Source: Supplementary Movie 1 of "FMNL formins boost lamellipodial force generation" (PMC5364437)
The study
The authors study two formins, FMNL2 and FMNL3, proteins that help assemble actin filaments. They compare the two proteins' activities in vitro, and they remove them from mouse melanoma cells and fibroblasts to test what they do in lamellipodia (thin sheet-like protrusions) and in cell migration.

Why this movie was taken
It is part of the first description of FMNL3 in living cells. A B16-F1 mouse melanoma cell was transiently transfected with FMNL3 carrying EGFP at its C-terminus, which leaves the N-terminus free for its normal lipid modification (myristoylation). No drug or other treatment is mentioned. Left panel: FMNL3-EGFP fluorescence in greyscale, where brighter means more tagged protein. Right panel: phase contrast of the same cell. According to the methods, B16 cells for live imaging were plated on laminin-coated glass at 37 °C. The printed clock (minutes:seconds) runs from 00:00 to 08:14 over 50 frames, so about 10 s apart. Scale bar 10 µm.

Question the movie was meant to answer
Where in the cell is FMNL3-EGFP found, and how does its distribution relate to the cell's shape and movement over time?

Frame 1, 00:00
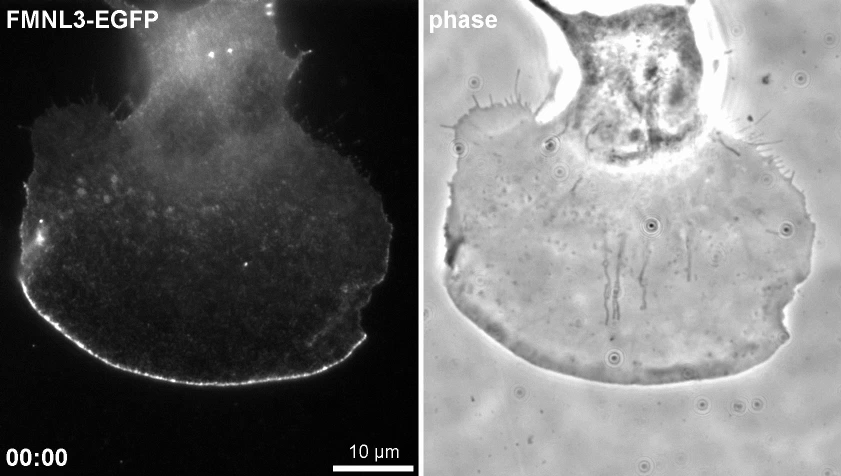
This B16-F1 melanoma cell is polarised for crawling: its thick body and nucleus sit behind a broad, flat lamella, with a lamellipodium along the curved front, visible as a narrow phase-dark rim. In such cells, Arp2/3 complex builds a branched actin network whose filaments grow against the front membrane, while adhesions to laminin let that growth push the edge outward. Formins such as FMNL3 can add to this by nucleating or elongating filaments. They are normally autoinhibited. In other B16-F1 experiments Cdc42 released FMNL2 and FMNL3 from this state, but neither Cdc42 binding nor N-terminal myristoylation was itself what targeted them to lamellipodia (PMC5575334). The movie asks whether FMNL3 stays where the edge is working.

At the start, FMNL3-EGFP is concentrated in a thin, slightly beaded line at the very tip of the lamellipodium, not through the depth of the rim. This places it where filament ends should meet the membrane. The line ends at the front's corners, and the flanks, with their thin spikes or retraction fibres, carry much less. A patch at one flank coincides with a phase-dark fold, probably a ruffle, where overlapping membrane may add signal. Faint round spots in the lamella could be vesicles, and the haze over the body probably reflects thickness and soluble protein. Protrusion itself cannot be judged yet.

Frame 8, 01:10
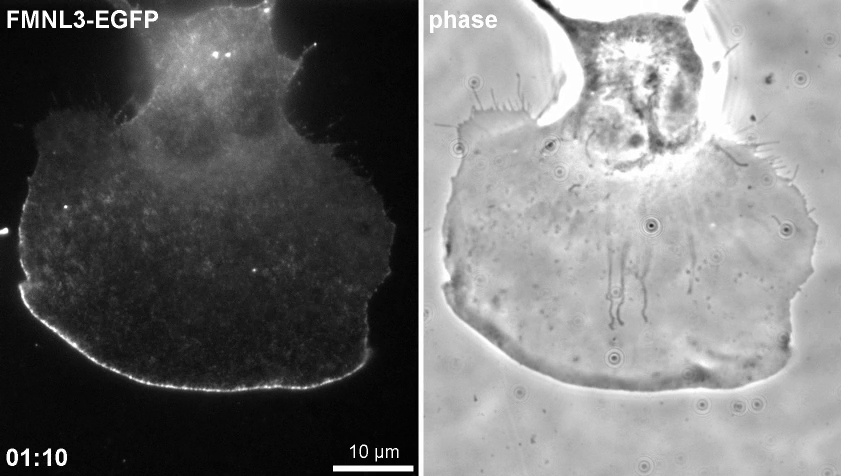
The lamellipodium is protruding unevenly, and FMNL3-EGFP travels with its membrane. Over 70 s the middle of the front advances by roughly 0.5-1 µm and the edge near the ruffle corner by about 0.5 µm, but the stretch at the opposite corner gains about 2 µm. Yet the tip line stays narrow and continuous throughout, so its brightness does not simply track local speed. FMNL3 left bound to filaments would be carried rearward with the actin network and broaden the line; its constant thinness instead suggests retention or continual replacement at the membrane.

The flank ruffle reorganises too: its FMNL3-EGFP patch stretches into a curved band, then shrinks into a notch at the front corner. Meanwhile the adjoining flank bulges slightly and keeps a thin, dimmer FMNL3 rim, probably a local, weaker lamellipodium. A new phase-dark fold behind the advancing opposite corner has no comparable FMNL3 patch, so overlapping membrane alone may not explain the first one. The round lamellar spots become less distinct, through movement, dispersal or focus.

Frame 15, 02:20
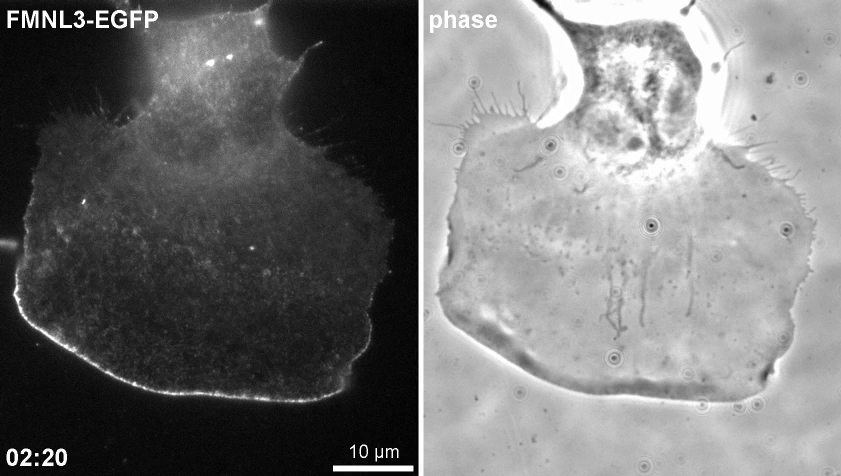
The cell keeps pushing its main front outward while remodelling both corners, and FMNL3 sorts with the front. The middle gains roughly 0.7 µm, and the stretch toward the non-ruffle corner about 1.5 µm, with the tip line still thin. That corner itself, which had been advancing, withdraws by more than 1 µm and folds from about 01:20, leaving a phase-dark thickening. FMNL3 first follows the indented edge as a blurred, beaded line, then dims around this narrowed end, so the strong accumulation belongs to the protruding sector rather than to edge membrane generally.

On the opposite side, the flank bulge flattens back and its upper FMNL3 rim fades to faint beads, while the lower part joins the main line as the notch smooths into a bright, pointed corner. Loss of local Cdc42-type activation could produce this, though the movie cannot separate that from loss of actin ends. Behind the oblique front beside this corner, a faint FMNL3 haze and phase changes suggest a small ruffle. Round lamellar spots reappear, possibly vesicles, favouring movement or focus over permanent dispersal. A sharper mid-lamellar spot jumps nearly 3 µm rearward between 02:00 and 02:10, as a motor-carried vesicle might.

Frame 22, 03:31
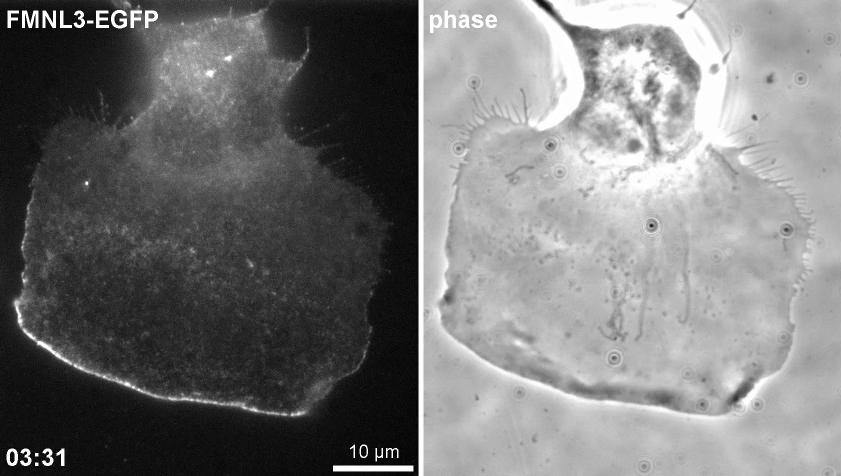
The cell concentrates its advance in the front beside the non-ruffle corner, which gains nearly 2 µm, while the middle gains about 0.6 µm and both corners stall or fold. The edge just around the non-ruffle corner withdraws by about 1 µm, leaving a sharp point beside an enlarging phase-dark fold. FMNL3-EGFP remains a bright, sharp line up to this point; beyond it, the fold carries a diffuse FMNL3 haze about twice as bright as the lamella but well below the tip line. Some FMNL3 therefore probably stays on the edge membrane as it lifts and folds, or is being released there.

On the opposite side, the corner briefly blurs around 02:40, probably as its edge lifts, then becomes pointed. The FMNL3 haze behind the neighbouring oblique front, briefly stronger at 02:30-02:40, fades by about 03:00 while phase texture persists farther inward. FMNL3 therefore probably leaves this ruffle as it moves rearward, although loss of focus could contribute. The adjoining flank regains a weak, beaded rim without clear advance, so recruitment need not mean net protrusion.

A bright lamellar spot shifts back and forth and streaks at 03:21, favouring a transported vesicle.

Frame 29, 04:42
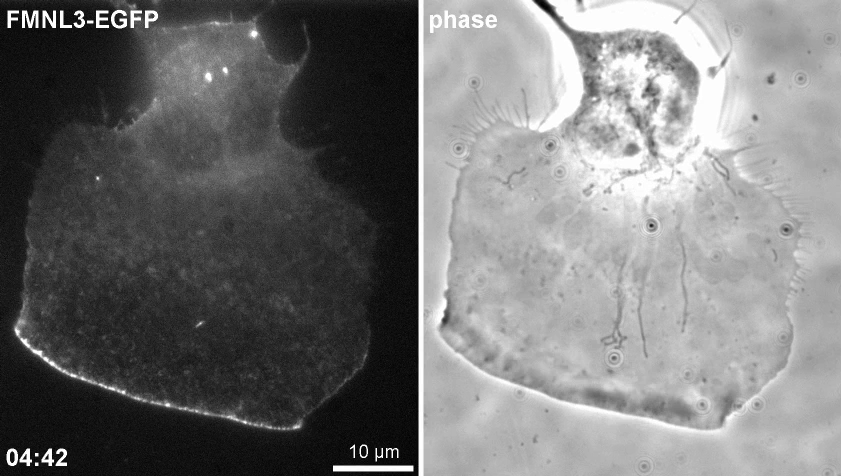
The cell extends its main front again, by about 1 µm in the middle and about 2 µm at the non-ruffle corner, while its most strongly FMNL3-marked sector narrows from the opposite end. There, the pointed corner slides about 3 µm frontward as the flank draws in slightly. The bright line's end moves with it, leaving only a faint, beaded rim: FMNL3-EGFP accumulation is being redrawn with the protruding sector.

Beside the non-ruffle corner, the phase-dark fold flattens, its FMNL3 haze fades by about 04:12, and the indented edge fills out by about 1 µm with only a weak FMNL3 line. Unfolding membrane could do this without much new actin assembly.

One bright spot, probably a vesicle, first jumps about 4 µm rearward between 03:31 and 03:41, then travels roughly 11 µm frontward by 04:42 in uneven steps of up to about 0.4 µm/s. Such two-way movement suggests microtubule-based transport; delivery to the edge is not seen. Mid-lamellar FMNL3 speckle overlaps the inward phase texture until about 04:02, so my earlier suggestion that FMNL3 leaves the ruffle is weakened; a focus shift clouds its later fading.

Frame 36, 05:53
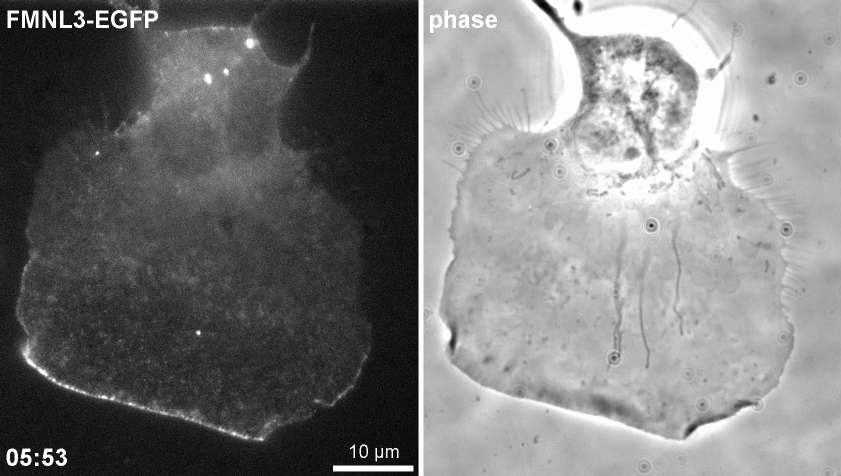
The cell keeps its main front advancing by about 1 µm while both ends give way, so the strongly FMNL3-marked sector shortens from about 37 to 32 µm. At the ruffle-side corner, the line's end slides another 3 µm frontward, with FMNL3 haze just behind the folded edge. At the opposite corner the edge refolds from about 05:02 and withdraws by about 1 µm, so the bright line now ends some 4-5 µm nearer the middle. A small FMNL3 patch and weak haze lie in the new dark fold, mostly beside the line's end and well below the tip line's brightness; the previous filling-out was short-lived. The turn from advance to withdrawal has thus moved along the front, from the outer corner toward the middle.

From about 05:33 the ruffle-side flank bulges outward by roughly 1 µm and regains a thin, weak FMNL3 rim, probably a small new lamellipodium. The opposite rear flank retracts about 2 µm, baring retraction fibres without FMNL3 enrichment.

The transported spot stalls about 10 µm behind the front, beside a thread-like organelle, probably a mitochondrion. The tip line persists meanwhile, so this vesicle's arrival is not needed to sustain it.

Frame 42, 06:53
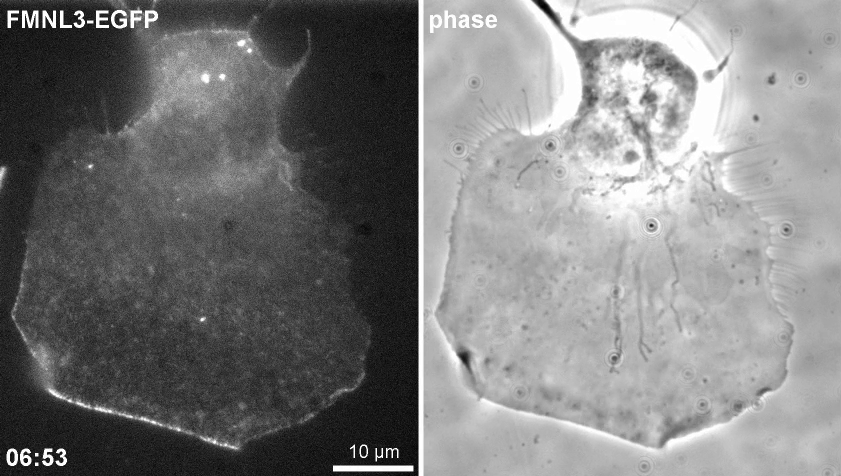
The cell's remaining front speeds up while its strongly FMNL3-marked sector narrows again, from about 32 to 25 µm. The middle gains about 1.6 µm in this minute, against roughly 0.9 µm/min before, and the opposite rear flank also retracts by about 2 µm. The tip line stays thin but does not brighten relative to the lamella, so faster protrusion is not matched by more visible FMNL3.

At the ruffle-side corner the line's outer end breaks down into a haze 2-3 µm wide, growing from about 06:13 beside an enlarging phase-dark fold. The edge is probably lifting and folding, carrying FMNL3 off the substrate and partly out of focus; release from the membrane would also blur it. Just above, the flank extends by about 0.6 µm into a new point with a thin, weak FMNL3 rim, so the small lamellipodium suggested earlier persists.

At the opposite corner the line's end shifts about 3 µm toward the middle. The fold beyond it carries a faint FMNL3 haze, then flattens, leaving a straighter, weakly marked edge. A small FMNL3 patch appears behind this corner around 06:33-06:43, another sign that FMNL3 can briefly persist on folding membrane.

The stalled vesicle drifts nearly 2 µm rearward, mostly before 06:30, without affecting the tip line.

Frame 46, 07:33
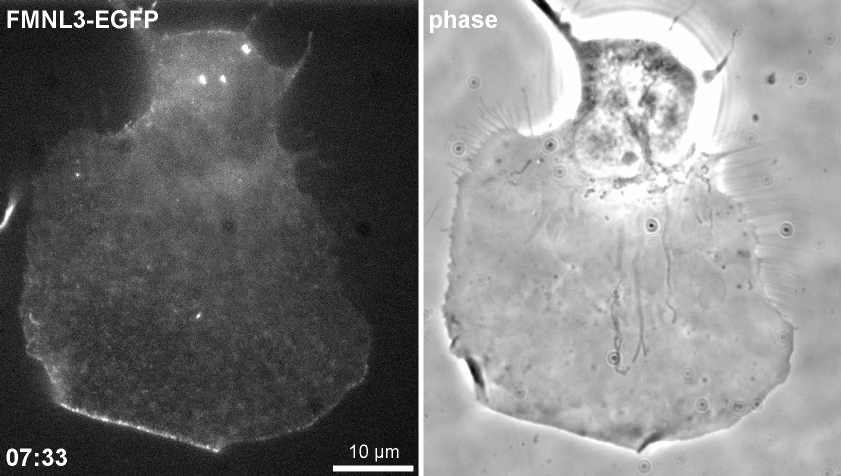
The ruffle-side flank's small lamellipodium fails and folds back. Its point withdraws by about 1 µm, and by 07:13 a phase-dark ridge forms along it. The weak FMNL3 rim then separates from the outer edge as a thin line, leaving a curled fragment 1-2 µm inside by 07:33. FMNL3 probably stays on the former edge membrane as it lifts and turns rearward, so it can at least briefly outlast productive protrusion. At the adjoining corner, FMNL3 haze gathers into a compact patch by 07:03, then disperses as the dark fold lengthens, through lifting out of focus or release from the membrane.

The main front gains about 1 µm in these 40 s, keeping its faster pace of about 1.6 µm/min, but its bright sector shortens from about 25 to 21 µm. Beyond the non-ruffle corner, the edge also bulges outward by about 1 µm, nearly as fast, with only a faint FMNL3 line. Local advance therefore does not require strong accumulation, although unfolding membrane may contribute. The opposite rear flank retracts another 1 µm or so. The mid-lamellar vesicle stays nearly still.

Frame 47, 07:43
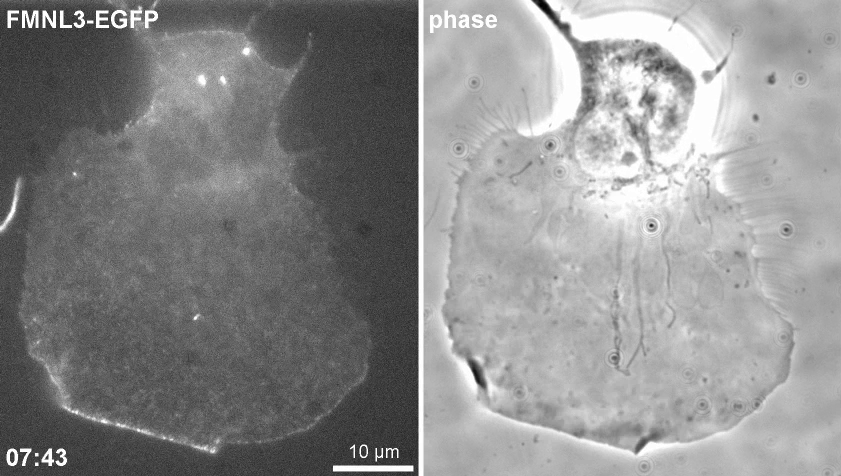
The cell keeps its front moving over these 10 s: the edge under the FMNL3-EGFP tip line advances by about 0.3 µm along the whole middle, the same pace of 1.5-2 µm/min as before. FMNL3 stays in a thin line there. The whole fluorescence field brightens, including the cell-free background, so the greyer lamella does not show FMNL3 release or recruitment.

The clearest reorganisation is on the ruffle-side flank, where the curled FMNL3 fragment loses its outline and leaves faint dots. This membrane is probably continuing to fold or move out of focus, or FMNL3 is dissociating from it; either way, the signal outlasted local protrusion only briefly. At the adjoining corner, the phase-dark fold persists without a bright FMNL3 patch, but a thin FMNL3 line now traces the edge beside it, perhaps because that edge has come back into focus. The small fold at the opposite corner thickens, and the bright line still ends beside it. Both ends of the active sector therefore remain at folding edges.

The mid-lamellar vesicle barely moves.

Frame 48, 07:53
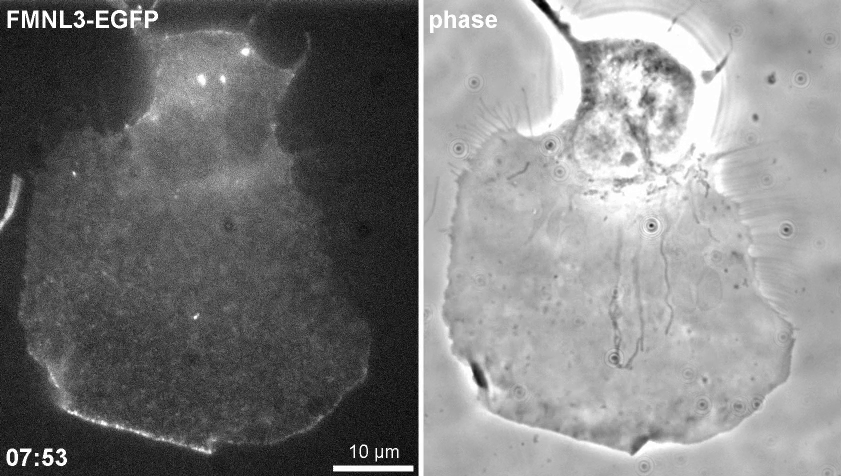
The cell again pushes its main front forward, by about 0.25 µm in 10 s, with FMNL3-EGFP in a thin line at the tip. The advance is small but uniform along the middle and seen in both fluorescence and phase contrast. The overall fluorescence drops back, in the cell-free background too, supporting the view that the previous brightening came from imaging rather than from FMNL3 itself.

The active sector is still being trimmed at its ends. At the non-ruffle corner, the phase-dark fold broadens, a short FMNL3-positive spur turns inward along it, and the bright line's end moves slightly toward the middle, by under 1 µm. Tip membrane carrying FMNL3 is probably being folded in there. At the ruffle-side corner, the fold becomes slightly more compact, while a faint FMNL3 haze lies just behind the line, probably on membrane that has lifted or folded inward. The curled flank fragment is now barely distinguishable.

A neighbouring FMNL3-positive edge, probably another transfected cell, changes from a sharp line into a wider, dimmer band, perhaps because it too is folding. The mid-lamellar vesicle stays put.

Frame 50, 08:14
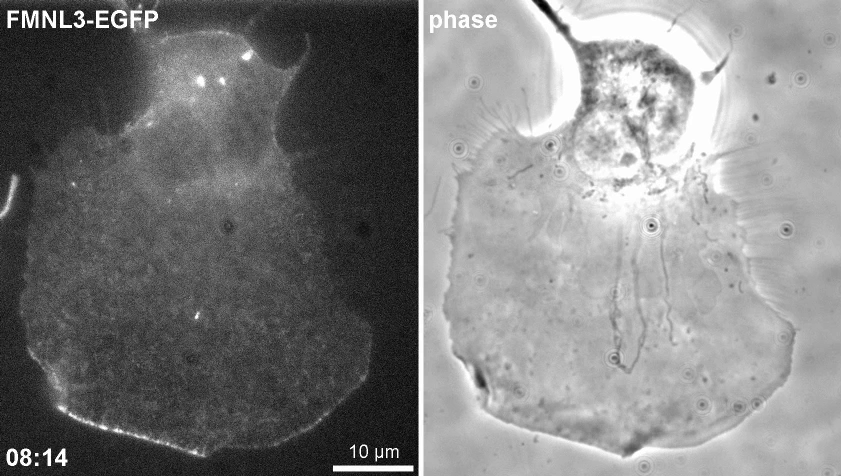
The cell ends the movie still pushing from a shortened active sector, with FMNL3-EGFP confined to the membrane tip there. The front's middle gains about 0.5 µm in 20 s, again roughly 1.5 µm/min, while the bright line narrows to about 19 µm. At the ruffle-side corner it now ends abruptly, the edge beyond it carrying diffuse haze as the compact phase-dark fold shrinks and breaks up. At the opposite corner the line's end shifts about 1 µm toward the middle; its fold spreads inward, and the neighbouring notch fills out with only weak FMNL3.

The neighbouring FMNL3-positive edge sharpens again, so its broadening was reversible, perhaps a brief lift rather than completed folding. A spot near the rear flank moves about 1.4 µm frontward, then stops, as a transported vesicle might.

Across the movie, strong FMNL3 accumulation follows the sustained protruding front and recedes where edges fold, but the front's middle more than doubles its speed without a brighter FMNL3 line. This fits local recruitment or retention at a working edge, with other factors setting how fast it moves; it cannot show that FMNL3 drives protrusion.

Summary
The crawling melanoma cell pushes out a flat lamellipodium, probably by Arp2/3-driven actin growth known from such cells, and holds FMNL3-EGFP at its membrane tip. From 00:00 to 08:14 the middle of the front advances about 8 µm: at roughly 0.6-0.9 µm/min until about 05:50, then at about 1.6 µm/min to the end. FMNL3 stays in a thin line at this edge throughout, suggesting retention or continual replacement at the membrane rather than rearward transport with actin.

Meanwhile the corners repeatedly fold. The non-ruffle corner withdraws from about 01:20 and refolds from about 05:02, and the switch from fast advance to folding sweeps along the front toward the middle. The ruffle-side corner carries a small fold from about 04:30 that enlarges after 06:00. The strongly marked sector is trimmed at both ends, from nearly 50 µm to 37 µm by 04:42 and 19 µm at 08:14. A small flank lamellipodium bulges from about 05:33 with weak FMNL3, then folds back by 07:13-07:33. The nucleus moves frontward by less than 2 µm, and one rear flank retracts by about 8 µm to leave fibres, so the cell becomes longer and narrower.

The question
FMNL3-EGFP is concentrated at the lamellipodium tip, with weaker signal on flank edges, haze over the body and a few mobile spots. It moves with the persistently protruding front and recedes as corners fold, as 00:00, 03:31, 05:53 and 08:14 show; folds keep only a diffuse haze for a while, and retraction fibres show no enrichment.

The movie answers location clearly for this cell, but the link to movement only partly. The front's speed-up is not matched by a brighter line: its contrast over the lamella falls by about half from start to end. Weakly marked edges also advance, nearly as fast as the main front at 07:33, and FMNL3 briefly outlasts protrusion on folding edges (03:31, 07:33-07:43). The display brightens to a greyer background over time, so absolute intensity is unreliable. One overexpressing cell without an actin marker or perturbation cannot show that FMNL3 drives protrusion.

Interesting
1. FMNL3 spots travel both ways. One jumps about 4 µm rearward, then moves about 11 µm frontward between 03:41 and 04:42 at up to about 0.4 µm/s, and stalls while the tip line persists. It probably marks a vesicle on microtubules (moderately sure); FMNL2 and FMNL3 are known on several kinds of vesicle (PMC5575334). Test with Rab and microtubule markers, nocodazole, and endogenously tagged FMNL3.

2. Strongly and weakly marked edges adjoin abruptly at a fold, and at the non-ruffle end this boundary travels along the front behind a zone of fast advance. It may separate zones of formin activation by Cdc42, or unfolding membrane may move the weak edge without much FMNL3 (the travelling boundary is clear, its cause a guess). Test with a Cdc42 sensor, an actin marker and FRAP on each side.

3. A faint FMNL3 rim lines the concave margin around the cell body, clear from 04:42 to 08:14, without protrusion there. It could be lipid-anchored protein on a steep membrane seen edge-on, or recruitment to a contractile edge (low confidence). Test with a membrane marker and a non-myristoylated mutant.

